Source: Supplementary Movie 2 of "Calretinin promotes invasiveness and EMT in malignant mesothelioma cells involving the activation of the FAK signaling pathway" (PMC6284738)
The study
The authors use lentivirus to overexpress the calcium-binding protein calretinin in human mesothelioma cell lines and compare them with the parental (wild-type) cells in migration, invasion and other assays.

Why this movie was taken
It is one of four time-lapse films of the invasion assay, most likely a wild-type control. Confluent cells on a thin Matrigel coat were scratched (nominal width about 1 mm), then covered with Matrigel (1 mg/ml), which also fills the gap, and medium. Unlabelled cells, greyscale transmitted light, IncuCyte imaging, single panel. Scans were 2 h apart; the printed clock runs from day 0, 0:00 to day 3, 16:00 (88 h). Scale bar 300 µm.

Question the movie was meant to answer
What do the cells on either side of the scratch do over time when the gap is filled with Matrigel, and how does the gap change, if at all?

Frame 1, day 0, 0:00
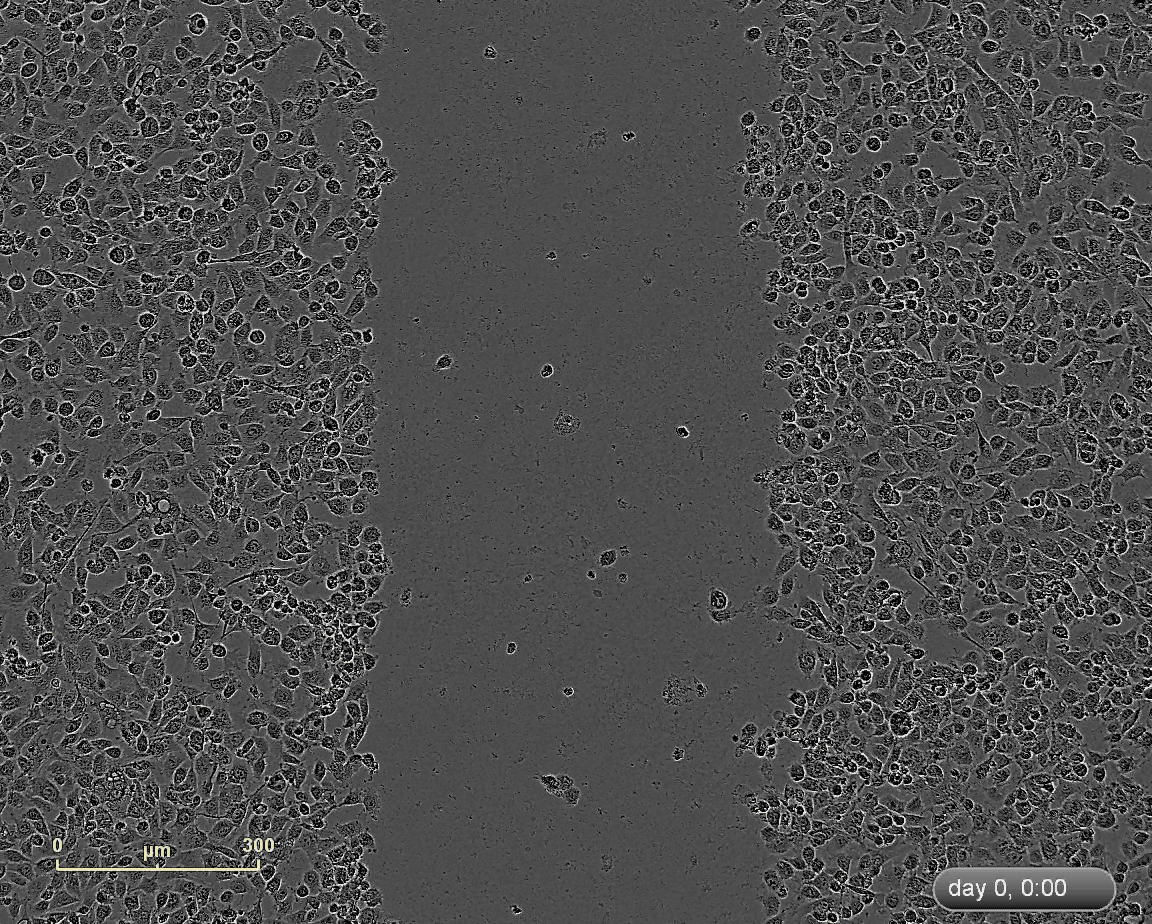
Human mesothelioma cells, tumour cells derived from the lining of the body cavities, form two facing sheets on a thin Matrigel coat, and more Matrigel fills the scratch between them. Matrigel is a basement-membrane gel rich in laminin and collagen IV. In an open scratch, freed edge cells normally extend lamellipodia, grip the substrate through integrins and crawl inward. Here they must also push through the gel or digest it, typically with matrix metalloproteinases, so closure would report invasion as well as motility. Division behind the edge could also help over 88 h. As a probable wild-type control, this film should show what the cells do without added calretinin.

At time zero the cells have not visibly begun to invade. Both margins are nearly straight, as the scratching tool left them, and the gap is about 600 µm wide, narrower than the nominal 1 mm. Many margin cells are rounded and clumped, probably from mechanical damage or loosened adhesion, and no broad lamellipodia are evident. Behind them the cells are dense but not perfectly sealed, mixing polygonal, spindle-shaped and round forms; some round ones may be in mitosis, others poorly attached or dying. A few isolated cells and remnants were left in the gap and could later be mistaken for invaders.

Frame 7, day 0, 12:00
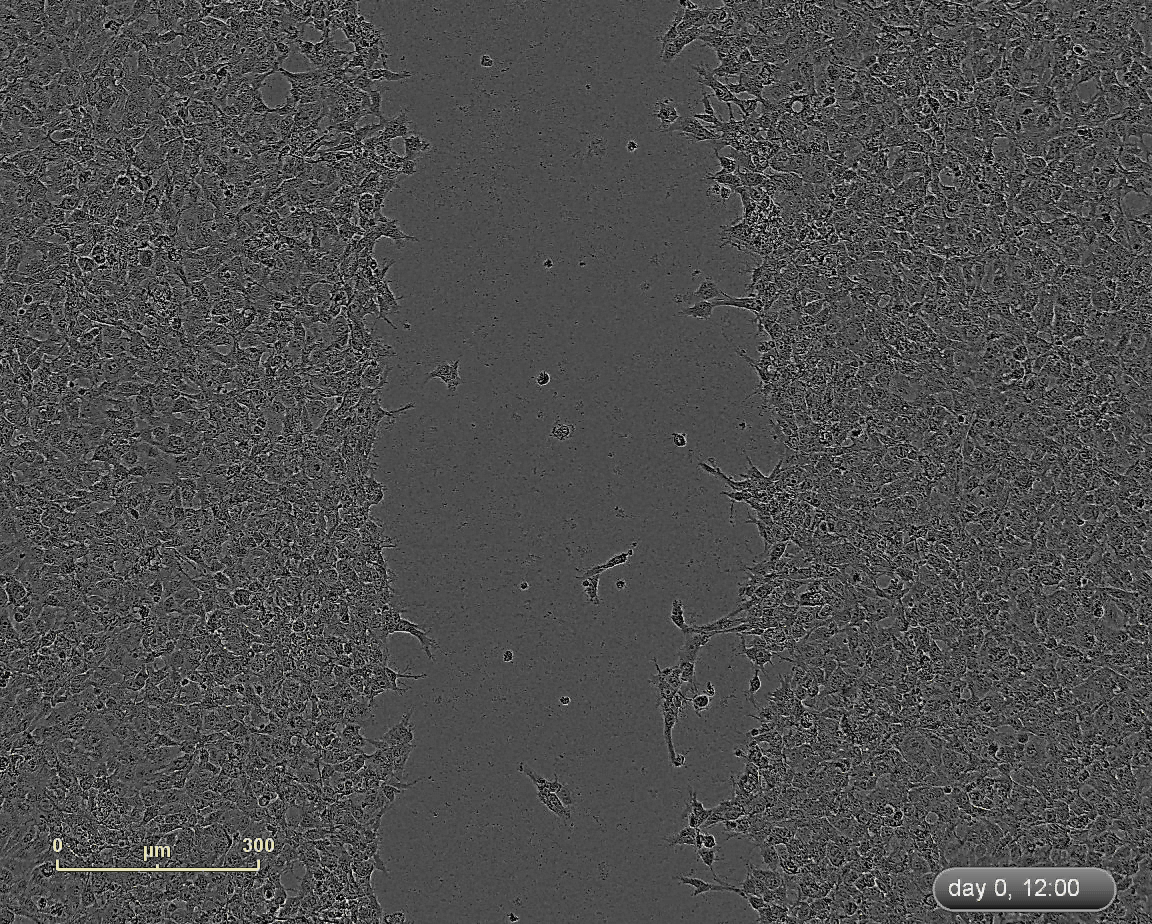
The cells have recovered from the scratch and begun to invade, though the gap as a whole has narrowed by only about 50 µm, nearly all from one side. Within the first 2 to 6 h the rounded cells flattened and spread, closing most spaces within both sheets. Their rounding was therefore mostly reversible, probably caused by washing and cooling, rather than death or mitosis. Spreading this fast points to renewed integrin adhesion and actin-driven protrusion; division alone would be too slow.

From about 4 h, edge cells push out thin, pointed processes, and by 12 h some advance as spindle cells or short strands, reaching up to roughly 100 µm ahead of one sheet, while the opposite margin shows mainly short spikes. This uneven front suggests a few leader cells finding or making paths through the gel, though proteolysis cannot be seen here.

Stranded cells also spread, and at least one appears to divide: it is round at 2 h, a pair by 4 h and two linked spindle cells by 8 h. Another, already tethered to the more active margin at 2 h, becomes part of a strand, so not all of that advance came from the sheet.

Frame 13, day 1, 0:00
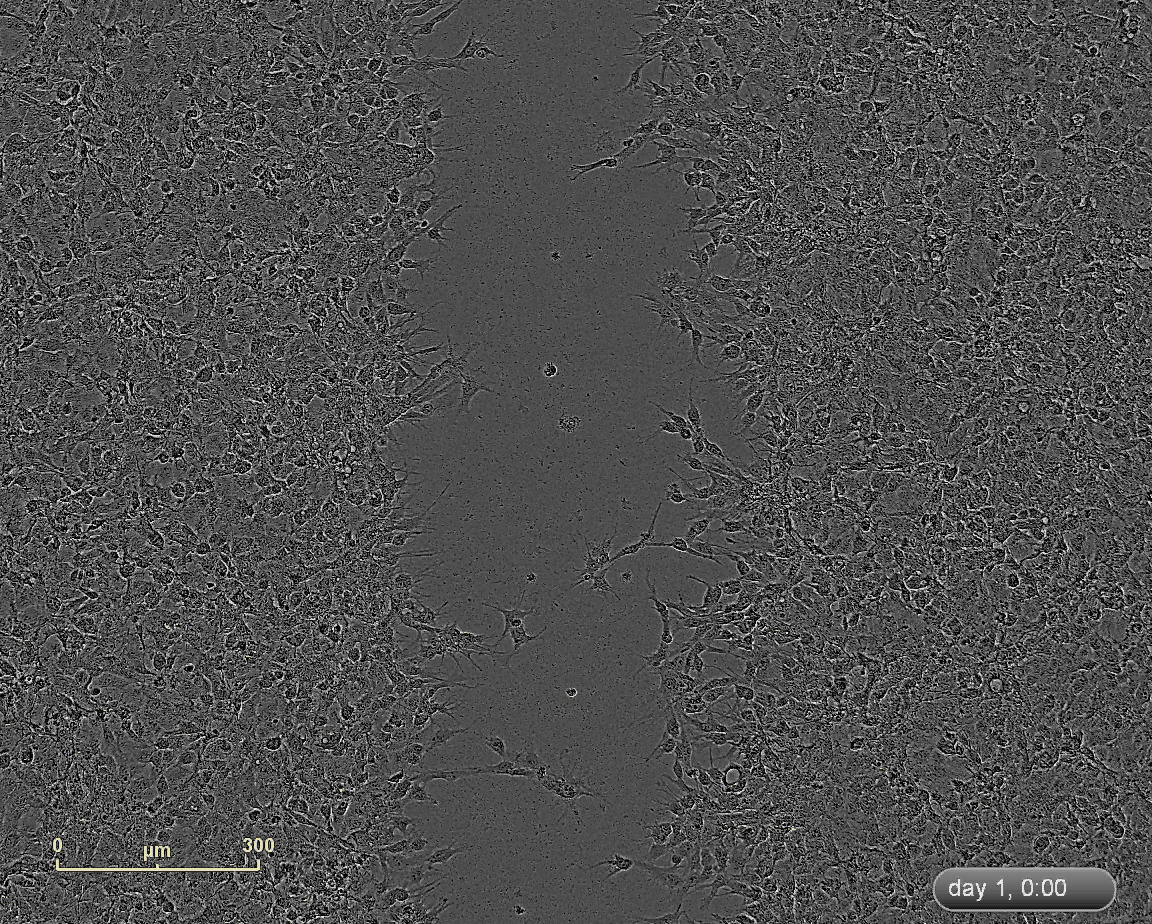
Both sheets are now invading as a front, narrowing the gap between their dense edges from roughly 520 to 400 µm. The margin that led earlier still advances about twice as far as the other, and its spindle cells are joined by others until separate strands merge into a ragged, multicellular edge. Few holes open behind it, so followers probably keep pace, perhaps helped by division.

The slower margin pushes out one strand from about 12 to 14 h and joins in along its length from about 16 to 20 h, extending many thin, straight, nearly parallel processes into the gap. These are probably actin-rich protrusions gripping and pulling on the gel, with local proteolysis possible but not visible. The delay may reflect the time cells need to polarise and remodel matrix.

Stranded cells again inflate the apparent reach, partly by multiplying: one near the slower margin has become two by 16 h, when a strand reaches it, and another in mid-gap has become a group of at least three by 24 h. Two groups then appear linked to opposite sheets by slender strands. The slower margin's first strand touches a small round body at 18 h. By 20 h a spread cell lies there, so the body was either a living cell that spread or a remnant picked up by the strand's leader. No strand yet spans the gap.

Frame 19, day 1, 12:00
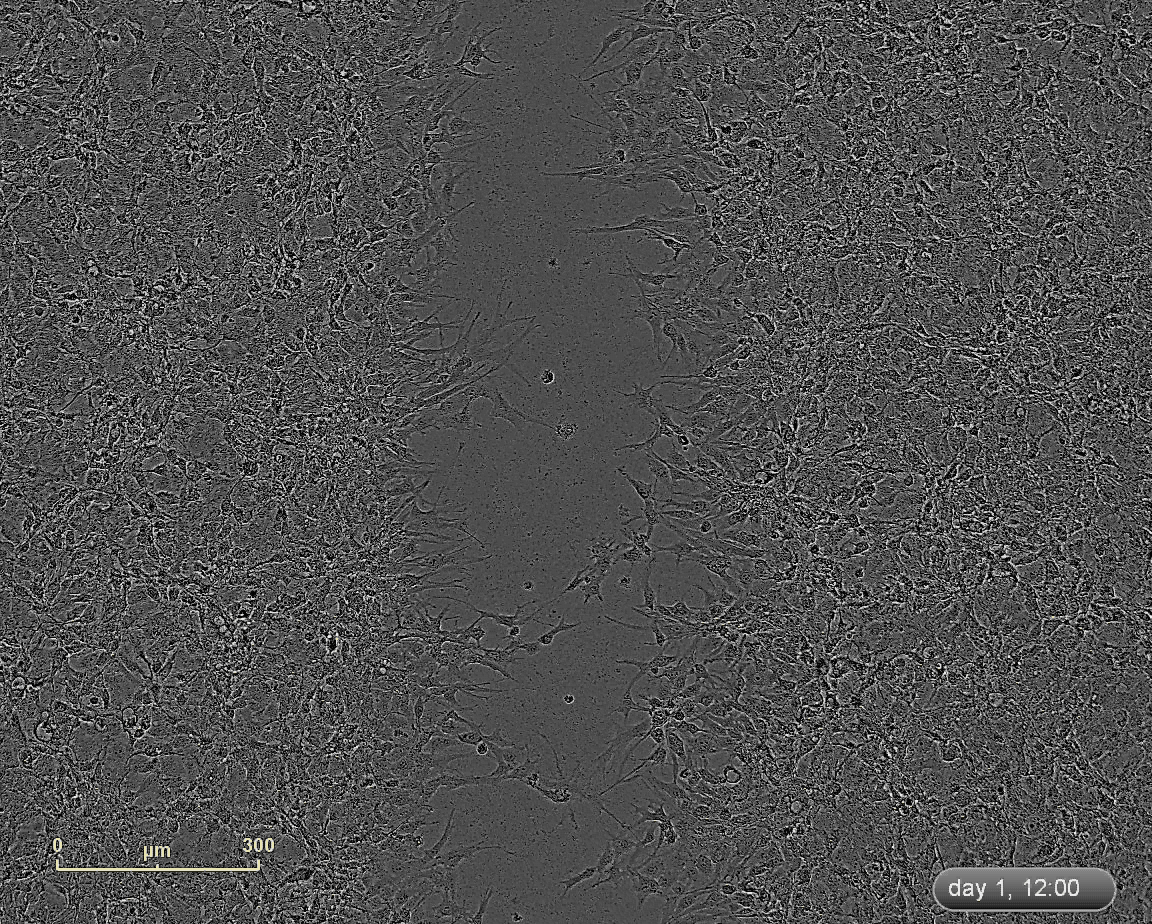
Leading cells keep invading, but the dense sheets behind them have stopped following. The sheet edges stay about 400 µm apart, while spindle cells and their processes narrow the clear space between them from about 320 to 250 µm, and less at the longest tips. Both sides now contribute about equally. At the previously leading front, cells fill spaces between strands, while new spindle cells extend long, tapering processes ahead. The slower sheet still advances mainly through needle-like protrusions. Front cells lie roughly along the direction of invasion, probably pulling against matrix at adhesions near their tips.

The leading front has nearly caught one stranded group, whose slender link has been reorganised into a short chain of cells. From about 28 h the lower strand sends a thin process toward the opposite sheet, and between about 32 and 36 h it meets, or overlaps at another depth, processes from that side. No cell body crosses.

Within both sheets, cells look more elongated and tightly interwoven, and they rearrange less: the cell pattern correlates at about 0.7 between scans 2 h apart, against 0.4 at 24 h. Crowding from continued division could hold cells in place in this way, and would also leave fewer cells free to follow the leaders, though this is a guess. The remaining small round remnants in the gap stay put and unspread, so they are probably dead cells or debris.

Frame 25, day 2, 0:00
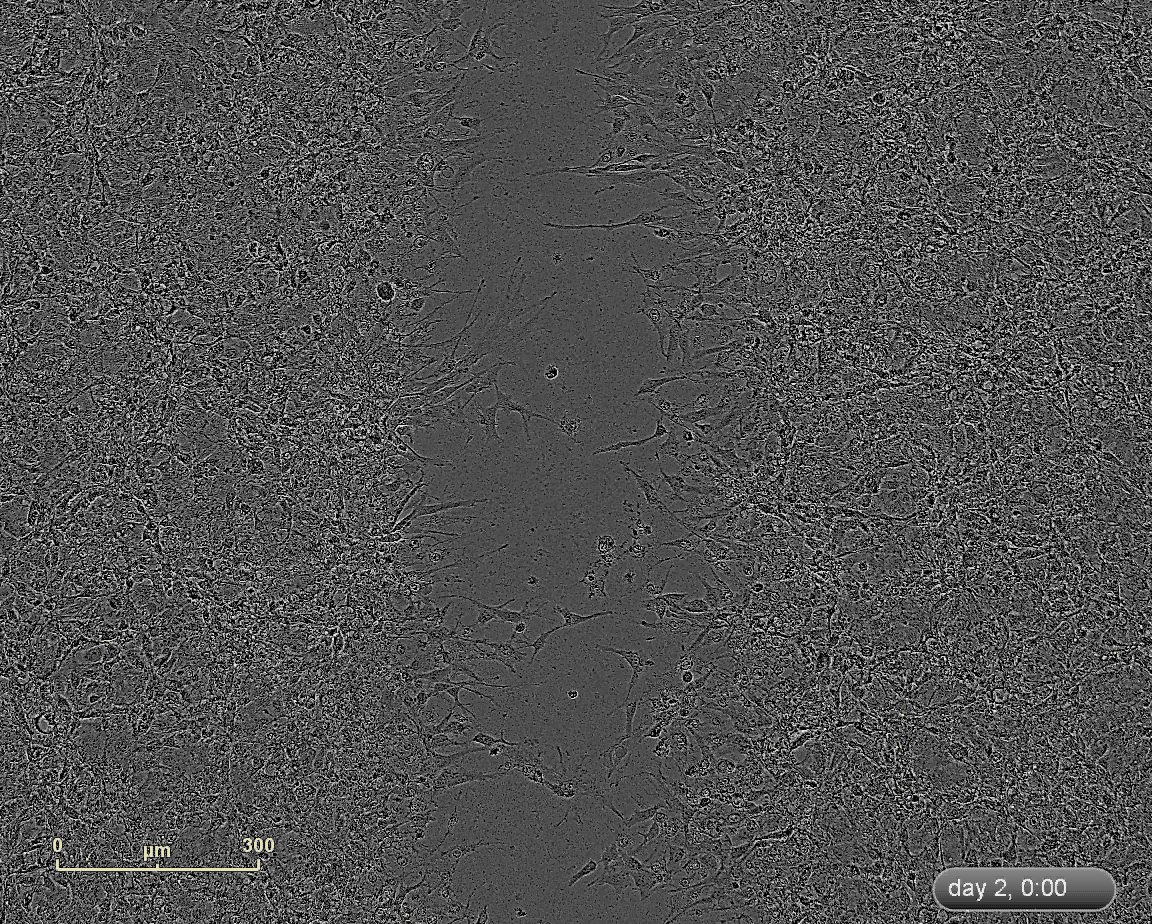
Invasion has largely stalled: the sheet edges remain about 400 µm apart, the clear space between leaders stays near 250 µm, and new protrusion no longer becomes general advance. Some leaders stay active. In the faster sheet, one spindle cell stretches its process roughly 30 µm farther into the gel, and a neighbour lengthens its existing arm by about 50 µm, both slowing to a halt by 46 to 48 h. Near the opposite margin, a detached cell elongates toward the faster sheet. Other tips hold position or thin, so the cells still grip the matrix, but few cell bodies follow. The lower strand's thin process still meets a process from the opposite sheet, without a cell body crossing.

The stranded group that the leading front had nearly reached does not consolidate. From about 40 h its cells round up one after another, and by 44 to 46 h they have broken into granular clumps, probably dying. The connection there was therefore temporary.

Both sheets become more granular, with less distinct cell outlines, although focus may contribute. A large, swollen round cell persists behind the slower margin for about 6 h, longer than a typical mitosis. Crowding, depleted nutrients or acidifying medium could be stressing the cells and limiting invasion, but none of these can be tested here.

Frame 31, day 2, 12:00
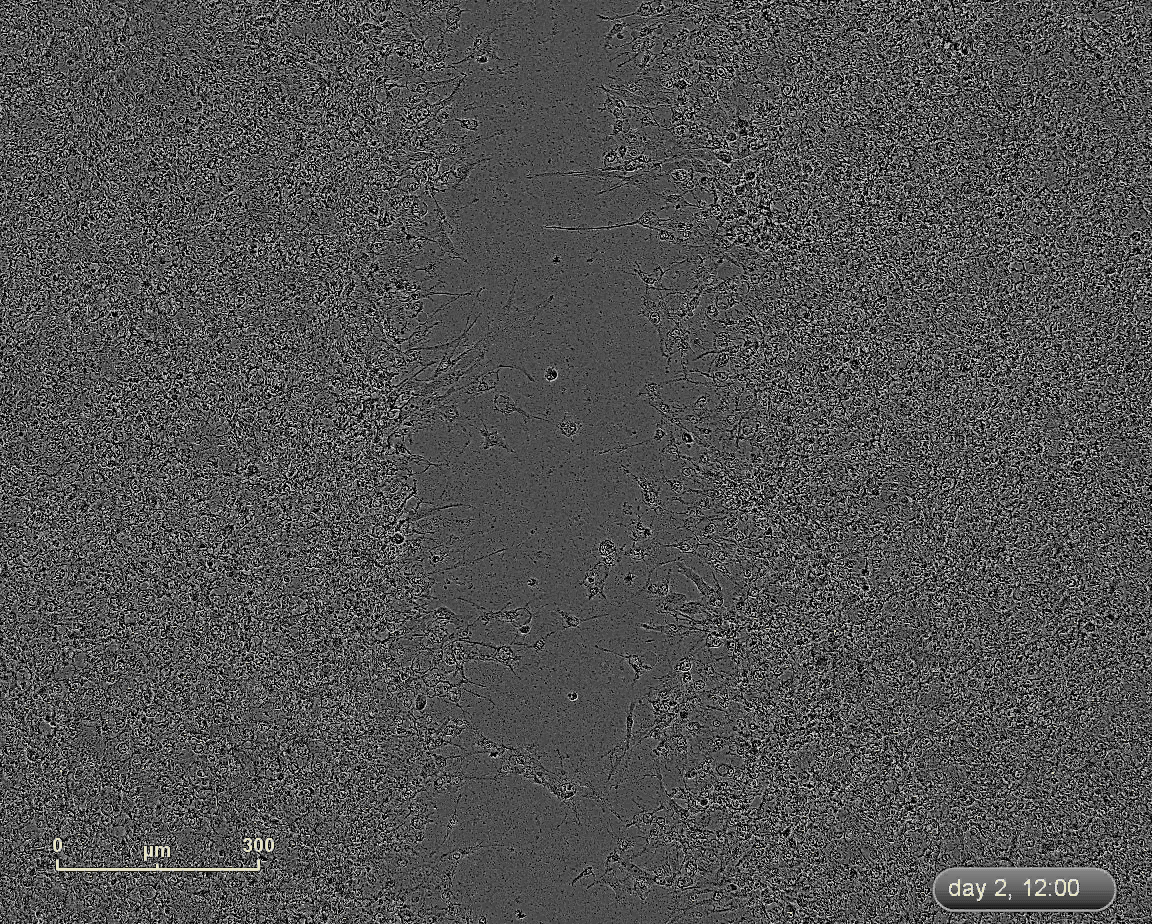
Invasion has stopped, and both cell populations are now deteriorating, probably by dying. Within the sheets, the interwoven spindle cells lose their outlines and become a uniform granular layer. This happens mostly in the first 4 to 6 h, slightly earlier in the slower sheet, then changes little. Blebbing, shrinkage and fragmentation would produce this texture. Multilayering or loss of focus could add to it, but front cells that remain sharp are also becoming granular. Behind the slower margin, the swollen round cell breaks into several dark bodies at 50 h and is gone as a unit by 52 to 54 h, which fits death after a prolonged, perhaps failed, mitosis better than a normal division.

At both margins, cell bodies shrink and round while thin processes stay stretched into the gel, probably as retraction fibres held by residual adhesions. Several former leaders and the detached cells in the gap now look like small bodies with spindly arms. The lower strand becomes beaded, and the cell whose process met it from the other side shrinks to a rounded body, yet their thin processes still touch or overlap. The sheet edges remain about 400 µm apart.

Decline throughout both sheets favours a shared stress, such as nutrient depletion or acidification, over a barrier at the front alone. Without a viability marker, neither death nor its cause can be confirmed.

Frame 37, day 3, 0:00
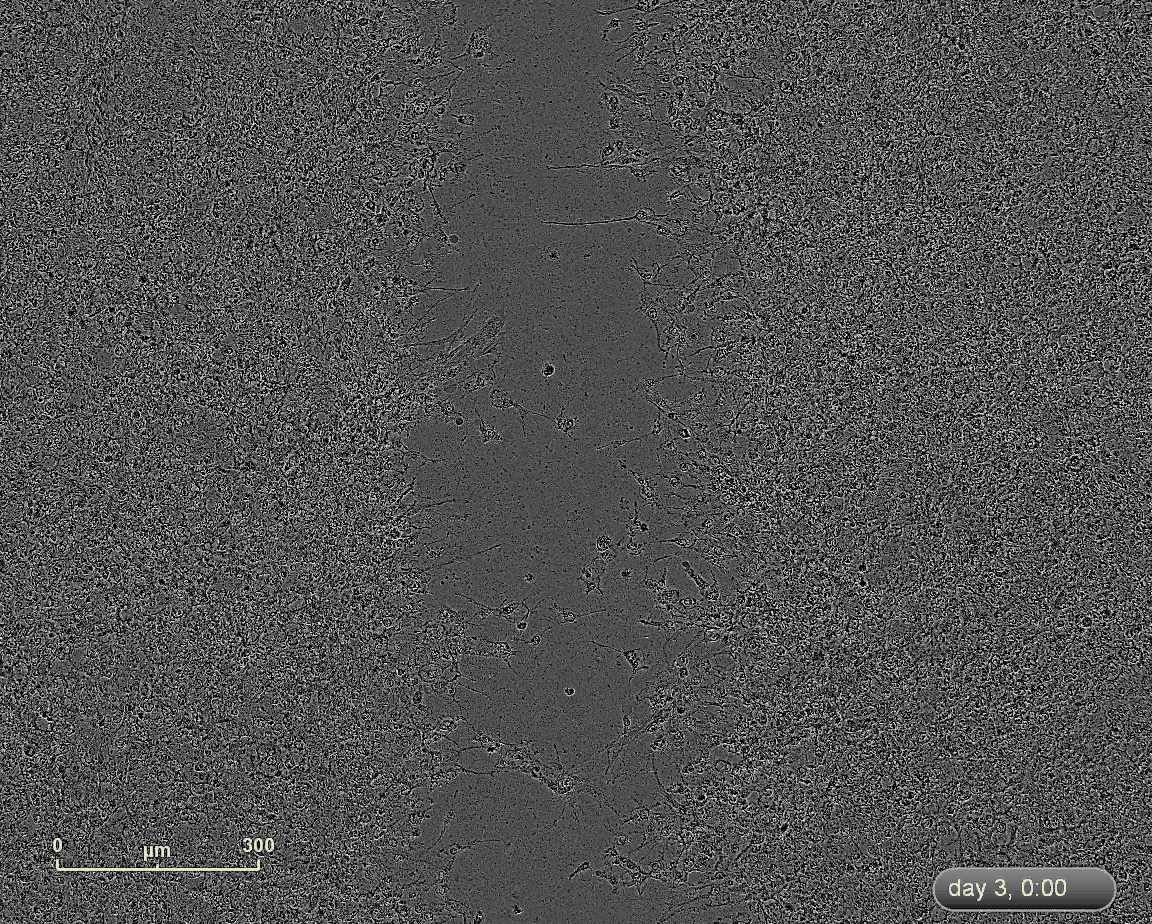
The cells have not resumed invasion, and those at the front continue a slow collapse, with the sheet edges still about 400 µm apart. The slower sheet changes most. Several of its long, curved processes disappear or shorten, leaving compact, granular cell bodies near the margin, and the small star-shaped cells ahead of it shrivel into irregular fragments. In the faster sheet, one of two long arms loses roughly 30 µm from its tip, while its neighbour stays the same length.

This uneven loss suggests that weakened adhesions let go one by one, or that the thin processes break up. Arms that persist for 12 h without bringing their cell bodies forward are probably passive remnants held by matrix, not active protrusions. The lower strand remains beaded, its thin process still touching or overlapping one from the opposite sheet, and no cell body crosses.

Within both sheets, the granular pattern has nearly frozen. Over 12 h it now changes hardly more than over 2 h (correlation about 0.6 for both), whereas at 36 h it fell from about 0.7 to 0.3 over the same times as cells rearranged. Cells therefore no longer move past one another, and no large areas peel away. Most damage was probably done earlier, although living but arrested cells cannot be excluded.

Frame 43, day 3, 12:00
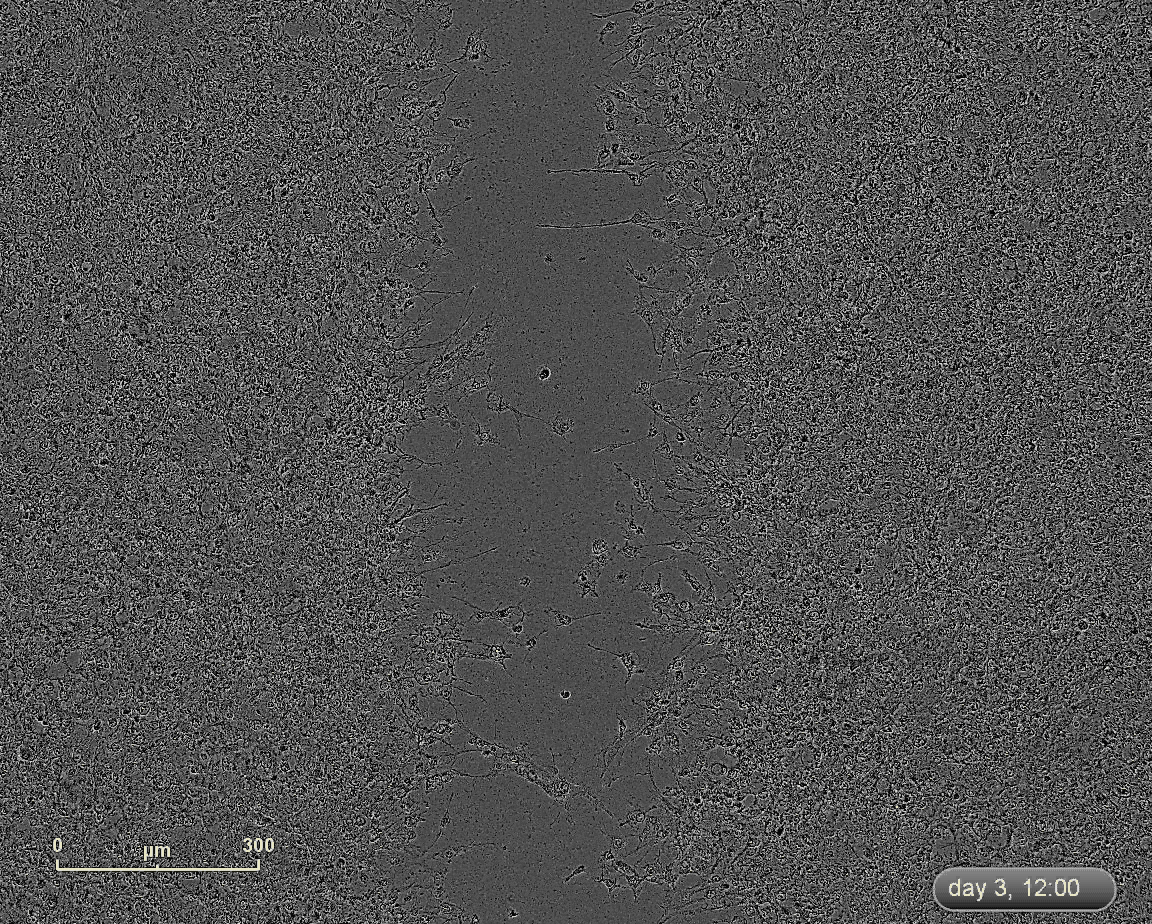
The cells appear essentially arrested: neither sheet invades or retreats over these 12 h, and the sheet edges stay about 400 µm apart. The two long arms of the faster sheet keep nearly the same length, and the cell bodies of the beaded lower strand stay short of the opposite sheet, joined to it at most by the same thin processes. Small losses continue at the slower margin, where a round body near the tip of one process is no longer distinct, but the collapse of front cells has nearly run its course.

Living mesothelioma cells would be expected to extend, retract or reposition such fine processes between scans. Their persistence therefore strengthens the view that they are passive remnants, although it does not prove death. The surrounding Matrigel probably holds them, and the granular sheets, in place, which would explain why little detaches.

The unchanged gap therefore says little about invasive ability now; that is better judged from the first 36 to 48 h, when cells were visibly advancing.

